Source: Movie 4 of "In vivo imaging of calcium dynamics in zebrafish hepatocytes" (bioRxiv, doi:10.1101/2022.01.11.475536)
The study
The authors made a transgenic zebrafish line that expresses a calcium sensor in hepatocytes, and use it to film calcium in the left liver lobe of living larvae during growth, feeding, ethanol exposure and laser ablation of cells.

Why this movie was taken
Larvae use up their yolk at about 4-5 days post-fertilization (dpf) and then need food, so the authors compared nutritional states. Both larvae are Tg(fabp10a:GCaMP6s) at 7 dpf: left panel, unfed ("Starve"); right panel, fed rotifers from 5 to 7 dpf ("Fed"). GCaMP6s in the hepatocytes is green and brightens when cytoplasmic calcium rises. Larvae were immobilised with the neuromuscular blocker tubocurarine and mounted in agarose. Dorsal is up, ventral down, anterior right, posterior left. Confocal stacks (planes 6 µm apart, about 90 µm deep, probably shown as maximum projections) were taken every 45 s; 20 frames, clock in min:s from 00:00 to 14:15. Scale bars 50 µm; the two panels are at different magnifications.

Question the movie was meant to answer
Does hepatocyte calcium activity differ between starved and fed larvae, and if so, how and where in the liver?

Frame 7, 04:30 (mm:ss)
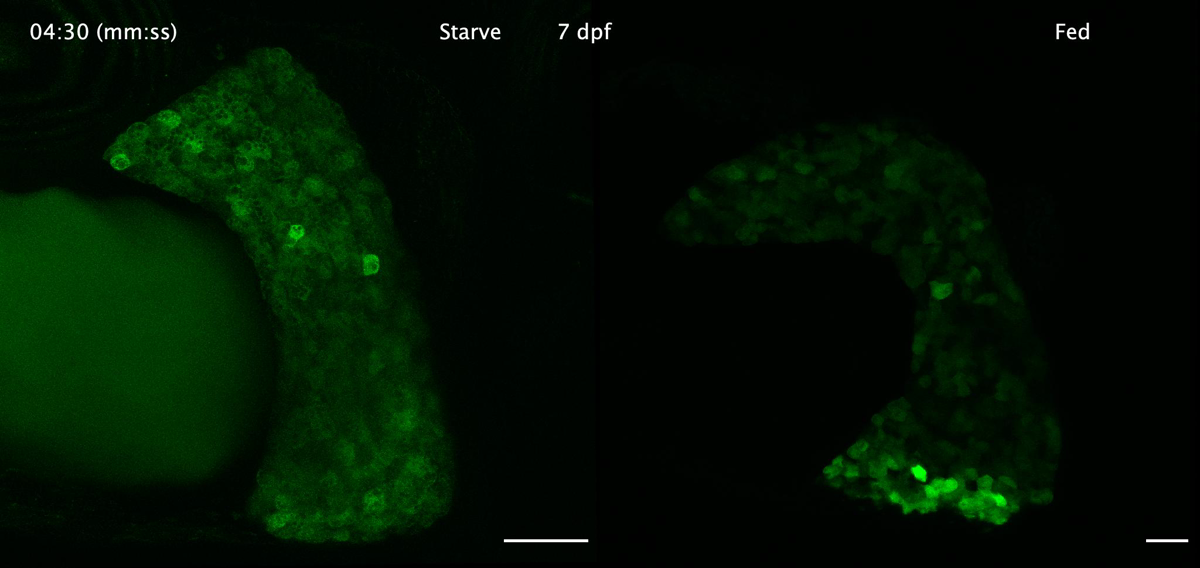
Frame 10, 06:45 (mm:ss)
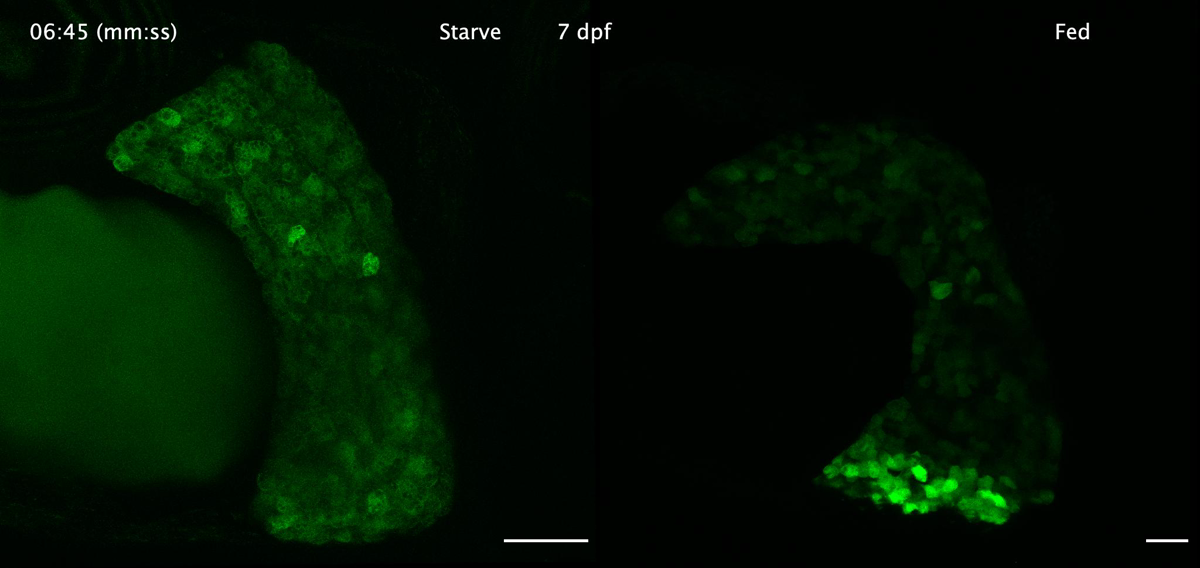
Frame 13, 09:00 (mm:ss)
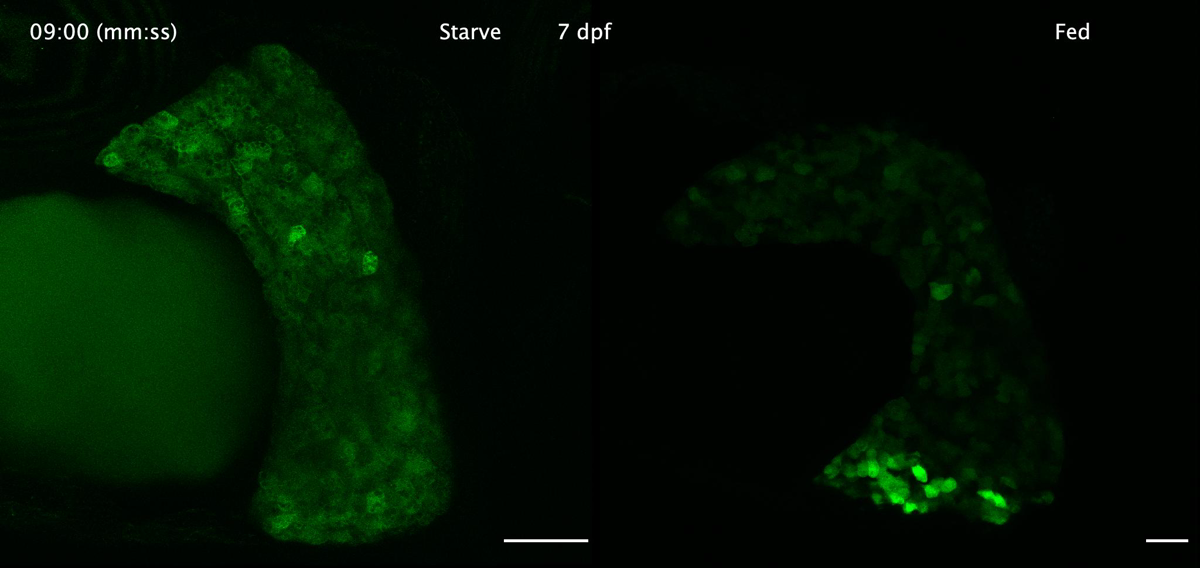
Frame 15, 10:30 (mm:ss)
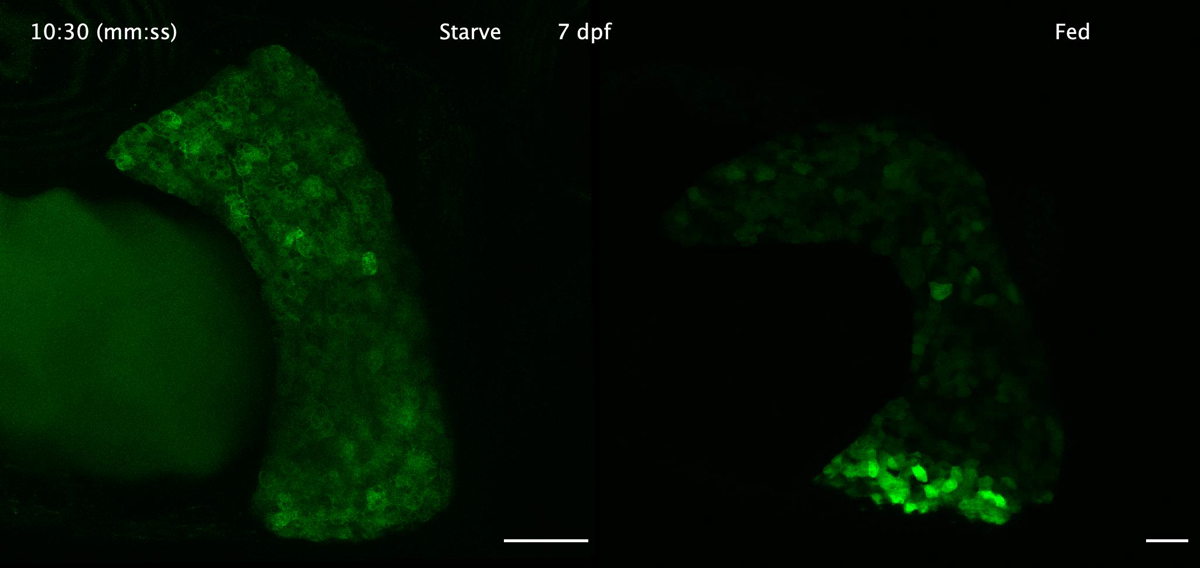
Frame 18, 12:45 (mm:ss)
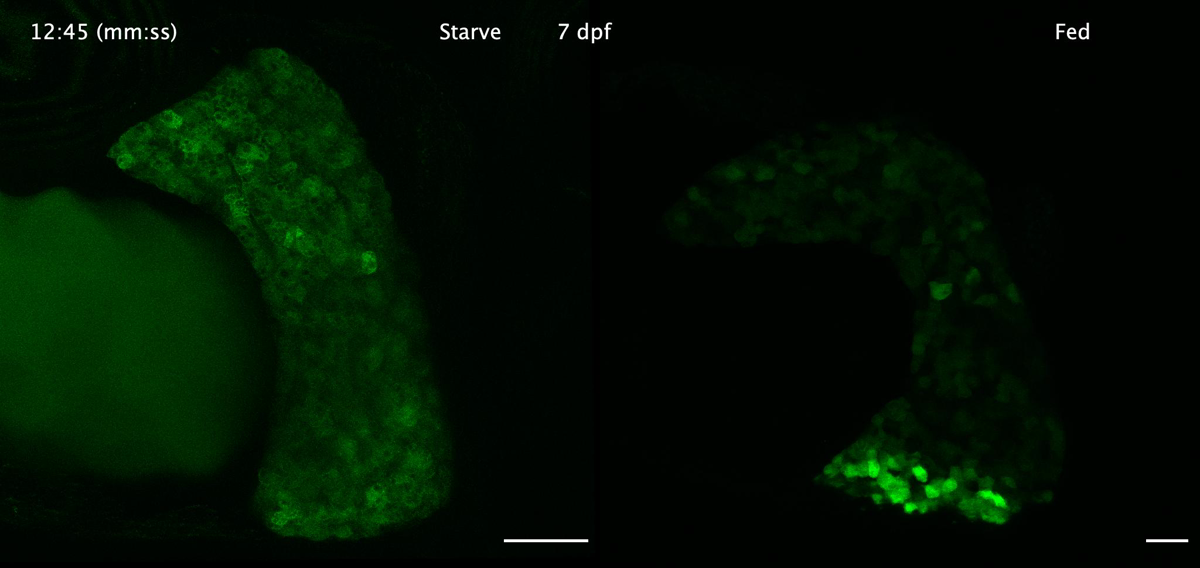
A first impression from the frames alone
Two timescales: dips and rebounds nested inside repeated multi-minute episodes. Seen: the anterior group is up at 04:30-05:15, dips at 06:00, rebounds at 06:45 and recovers by 09:00. It rises again by 10:30, dips at 12:00, partly rebounds at 12:45 and falls by 14:15. The mid-lobe fades smoothly through the second dip, so focus loss is unlikely. Inference: faster spikes may be gated by a slower process such as pulsed delivery of a cue, IP3 receptor or store recovery, or gut-linked pulses. The two-minute pattern could instead be aliasing of much faster spikes by the 45 s sampling. Two cycles do not prove a rhythm.

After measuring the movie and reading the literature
Fed fish liver calcium flickers between longer dimmings
In one fed zebrafish larva, a few liver cells at the front of the liver's lower tip brightened, dipped briefly and re-brightened twice, with a deeper dimming in between; the dips are real and already drawn in the paper's own graph, but this slow recording cannot tell a second, slower clock from calcium pulses repeated at irregular intervals.

What cannot be tested comes first: with 45 s between stacks, two episodes and one fed animal, no measurement here can establish a slow clock that gates faster pulses.

Hepatocytes signal with pulses of cytoplasmic calcium. In the fed larva of Movie 4 these are confined to the ventral tip of the left lobe. The first reader noticed that the anterior part of that tip brightens, dips, rebounds, fades, then does the same again.

The pixels agree. In the clearest anterior cell, brightness at frames 7-20 runs 97, 87, 66, 86, 63, 38, 21, 34, 81, 69, 55, 66, 53, 33, from a start near 12. Quiet tissue in the same frames fades smoothly and drift is negligible. It is a subset of cells: at a fixed threshold 6 of 23 active cells dip at 06:00 (5 of 11 anterior, 1 of 9 posterior) and 4 of 23 at 12:00, all anterior. Dip sizes at the two times correlate (r = 0.68 over 23 cells), though neighbours are not independent. A smooth gradient along the tip is weak (r = 0.27 and 0.03), and a stricter detector caught only one of these dips.

Two timescales are a different matter. Peaks near frames 8, 10, 15 and 18 can be pulses within episodes, or one irregular train in which a late pulse leaves a deep trough. For the train: depth follows the gap to the next pulse in 7 of 7 selected cells, and first-frame losses after a peak are alike before rebound and trough (18 and 20 %, 15 and 21 %). Against it: the later fall is steeper, a one-process simulation gave the pattern in 0-21 % of runs, and posterior cells share the trough but mostly not the first dip. The shortest interval is two samples, so faster synchronised spiking cannot be excluded.

The dip and rebound is not particular to feeding. In Movie 1, at 5 dpf, 8 of 26 active cells, in the dorsal tip, dip at frame 13 and rebound at 14 while ventral tissue stays flat. Other movies give only scattered dips.

The paper plots the finding. Figure 2D, from this animal, shows the dip at about 405 s, rebound at 450 s, trough near 600 s, and a second dip and rebound at about 765 and 810 s. The text says only that oscillations are synchronised. In perfused mouse liver, asynchronous spiking superimposed on propagating waves is already described (PMC6180170).

I conclude that the observation is correct for a few cells of one larva and is already plotted; the cause is untested and the nested-clock reading undecided. One plane at 1 Hz for an hour, in several fed larvae, would be the test.

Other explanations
1. Quick pulses inside a slow envelope, as the first reader proposed (about 25 %). For: the trough is shared across the tip, whereas frame-9 dips pass threshold in 5/11 anterior but 1/9 posterior cells; the fall speeds up before the trough; second rise is ~0.5 frame earlier in the anterior (14.4 vs 14.9, r = -0.79, n = 15). Against: only two episodes, the second cut by the end; similar first-frame losses; the first rise shows only a weak gradient (r = -0.32, n = 18).
2. Aliasing of much faster oscillations (about 20 %). For: the first peak interval is exactly two samples, the Nyquist limit, so 90 s is not a measured period. Against: neighbours dip together and falls run smoothly over 3-4 frames; fast synchronised spiking remains possible.
3. Focus loss, movement, flicker or bleaching (about 5 %). Against: drift, quiet tissue and most posterior cells do not follow the dips; bleaching cannot rebound. A local z movement cannot be fully excluded from a projection.
Mechanisms (pulsed cue, gut pulses, IP3 receptor or store recovery): untested and not testable here.

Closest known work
Nearest: source preprint 10.1101/2022.01.11.475536 (opened; figures 6, 21). Same animal, same traces in Fig 2D; it does not discuss the dips. Left as new: only the description that a subset of anterior cells dips twice, and its measurement.
PMC6180170 (opened): perfused mouse liver, vasopressin, 1300 hepatocytes every 4 s for 1600 s; 'asynchronous cytosolic Ca2+ spiking behavior superimposed on propagating Ca2+ waves'. Same: local spiking on regional coordination. Differs: mouse, imposed hormone, 11-fold faster sampling, no feeding.
PMC5021255 (opened): review on oscillation shape, duration and baseline; no nested hepatocyte rhythm in the passages read.
PMC8601605 (opened): fly wing disc spikes, transients, waves and fluttering; a general parallel.
PMC10987586 (opened at search terms): zebrafish liver extracellular ATP; no match for calcium or oscillation.
PMC5430227 (tried, not in the collection).
PMC12341962 (abstract only): HEK293 oscillations changing from thin to broad in one trace.

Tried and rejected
Drift and focus: rejected. Flicker: rejected, dorsal and neck second differences near zero. Repeated frames: none. Clipping: few cells, cannot make dips. Scan-line banding as a sign of sub-frame spikes: looked at enlarged, no convincing stripes beyond fixed structure at the lower edge. A feeding-specific pattern: not supported, since Movie 1 at 5 dpf has a similar dip and rebound. A single exponential decay: does not fit, falls accelerate. One-process simulation: reproduces the pattern in a minority of runs only, 0-21 % depending on settings. Strict episode detector: flagged 11 dips in the fed ventral panel, 7 of them at frame 14 (the trough itself), 1 at frame 9, 0 at 17, so dips at 9 and 17 were judged by the second-difference measure.

